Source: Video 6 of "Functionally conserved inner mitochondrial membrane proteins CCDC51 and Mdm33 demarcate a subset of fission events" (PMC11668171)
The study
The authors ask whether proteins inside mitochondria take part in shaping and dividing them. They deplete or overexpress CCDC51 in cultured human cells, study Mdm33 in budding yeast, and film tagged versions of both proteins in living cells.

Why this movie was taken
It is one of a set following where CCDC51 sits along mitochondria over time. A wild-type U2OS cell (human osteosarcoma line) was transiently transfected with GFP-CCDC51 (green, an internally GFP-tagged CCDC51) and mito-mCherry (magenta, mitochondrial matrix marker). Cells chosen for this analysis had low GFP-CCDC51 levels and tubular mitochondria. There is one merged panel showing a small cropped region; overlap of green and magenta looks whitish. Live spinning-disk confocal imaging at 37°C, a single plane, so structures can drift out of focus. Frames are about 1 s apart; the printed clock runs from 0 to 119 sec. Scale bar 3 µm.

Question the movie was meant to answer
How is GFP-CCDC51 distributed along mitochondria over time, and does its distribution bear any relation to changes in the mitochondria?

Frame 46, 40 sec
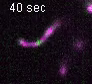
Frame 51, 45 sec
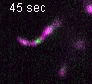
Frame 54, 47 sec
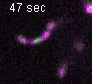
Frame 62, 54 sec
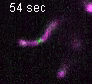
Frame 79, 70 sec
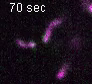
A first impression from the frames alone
The CCDC51 focus loses strength abruptly several seconds before the lasting matrix break. Seen: the focus is compact at 54 sec (frame 62), a dimmer, broader bridge by 57 sec (frame 65) and weak by 61 sec (frame 69). My notes place the drop at about 55 sec and the lasting matrix break at 62 sec. Inference: a simple marker of a narrow neck should stay until the neck is cut, so partial disassembly before the cut suggests that release or remodelling of the assembly is a step in scission. Caveat: the lower neighbouring mitochondrion brightens around the same time, so a small focal shift could contribute, although both arms stay bright.

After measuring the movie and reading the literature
CCDC51 cluster spreads before the mitochondrion visibly divides
In one filmed division of a human mitochondrion (1 of 1 measured this closely), a tight cluster of the inner-membrane protein CCDC51 loosened within about a second and spread into the neighbouring half micrometre, six to seven seconds before the halves were lastingly apart; two other filmed divisions did not do this.

The tests that would decide the cause (membrane markers, z-stacks, blocking DRP1, many aligned divisions) cannot be run on these files, and two of the four other movies opened go against dispersal as a general step. What follows concerns one division.

A mitochondrion must divide two membranes, and CCDC51, an inner-membrane protein, gathers at about a third of division sites (28 of 78 in the paper). The first reader saw the CCDC51 focus in Video 6 fade seconds before the halves part, and proposed that its release is a step in the cut.

The fading is real. The focus is bright and near the resolution limit up to frame 62. At frame 63 (clock 55 s) GFP within 2.5 pixels of the junction falls 40% in one frame, 3.2 times the usual scatter, with a change point at 62-64. The lasting matrix gap starts near frame 70 (62 s); GFP is clearly gone from the gap only at frame 78. The neighbour and total mCherry show no step.

The protein mostly spreads rather than disappears. Fitted width goes from 317 to 668, then 455 nm with nearly constant area; GFP within half a micrometre stays at 95-96%, and the flanks then brighten. Against this, total GFP dips briefly in frames 63-64, and an earlier fall near frame 16, probably focus, was larger in a sustained-drop test, though without the widening.

The order is less clear than it seemed. One frame after the spread, the matrix valley deepens from 0.50 to 0.32, then partly recovers before the final break. The cut or a near-cut could already have happened with the tips still touching. Similar dips at frames 7-15 left the focus intact, so neither a cut nor mere narrowing can be read from the dip alone.

Elsewhere: in Videos 7 and 8 the focus survives the break and rides on one tip. In Video 9 CCDC51 and Drp1 fall together about 9-10 s before a clear matrix gap, a coarse possible repeat without GFP conservation. Video 10 could not be scored.

The source paper already reports dispersal at completion of fission in 18 of 28 events, citing this very row of Fig. 5 B. It does not give the lead time or the spreading, and its '40s' and '60s' panels look, by eye, like movie clock ~54 and ~36 s.

I rate this a finer-timed view of a reported behaviour. Seen: local spreading before the lasting matrix gap, in one event. Untested: that it precedes, or helps make, the membrane cut.

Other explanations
1. True release before the cut, so dispersal is a step in scission (first reader). ~20%. For: 6-7 frame lead over the lasting break; some GFP bridges the neck until about frame 70; similar order in Video 9. Against: one-frame lead over the first matrix dip; 2 of 4 other movies divide with the focus intact, so it is not required.
2. Focus shift or tilt of the neck in a single plane. ~15%. For: tube shape changes at frame 63; total GFP dips in 63-64; an earlier fall near frame 16 was of this kind. Against: no step in total mCherry or the neighbour, and the profile stays broad in 65-68 when total GFP is normal.
3. Stretch, motion blur, or splitting of one cluster in two without disassembly. ~12%. For: widest and double-shouldered at 63-64. Against: the compact focus does not re-form in 65-68. Splitting overlaps with the best explanation.
4. Bleaching, repeated frames or display artefact: <3%. Total GFP is similar in 55-62 and 65-76; no repeats.
5. Passive marker that only follows narrowing: unlikely. Early matrix dips had a bright focus, and in Videos 7 and 8 the focus outlasts the neck.

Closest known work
Nearest, opened: PMC11668171 (source): same protein and same event; reports dispersal simultaneous with completed fission in 18 of 28 events. Left as new: in this one event, the 6-7 frame lead over the lasting matrix break and the local spreading with little loss.
PMC5472732 (opened, passages): repeated inner-compartment constriction before division in neurons; similar in that matrix dips come and go before division; does not follow CCDC51.
Not opened, abstracts only: PMC10998583, tension-driven fission in which force can decouple the two membranes; PMC11617631, fission of double-membrane tubes under tension; PMC10052876, SLC25A46 puncta at fission and fusion sites, a different protein; PMC7479153, GFP-tagged Drp1 forms disassembly-refractory puncta, a caution on tags.

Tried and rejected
Rejected: duplicated frames; bleaching and whole-object dimming as the main cause, and a stage or focus step; large net loss of GFP from the region; passive narrow-neck marker. Not fully rejected: a brief focus contribution in frames 63-64. The automatic tracker in Video 7 probably jumps around the break, so I relied on the frames, not a check. Video 9 measures are coarse (25 frames, branched shape). The sustained-drop test did not single out frame 63. Seven literature searches found no paper beyond the source timing CCDC51 dispersal against scission; the search covers titles and abstracts only.

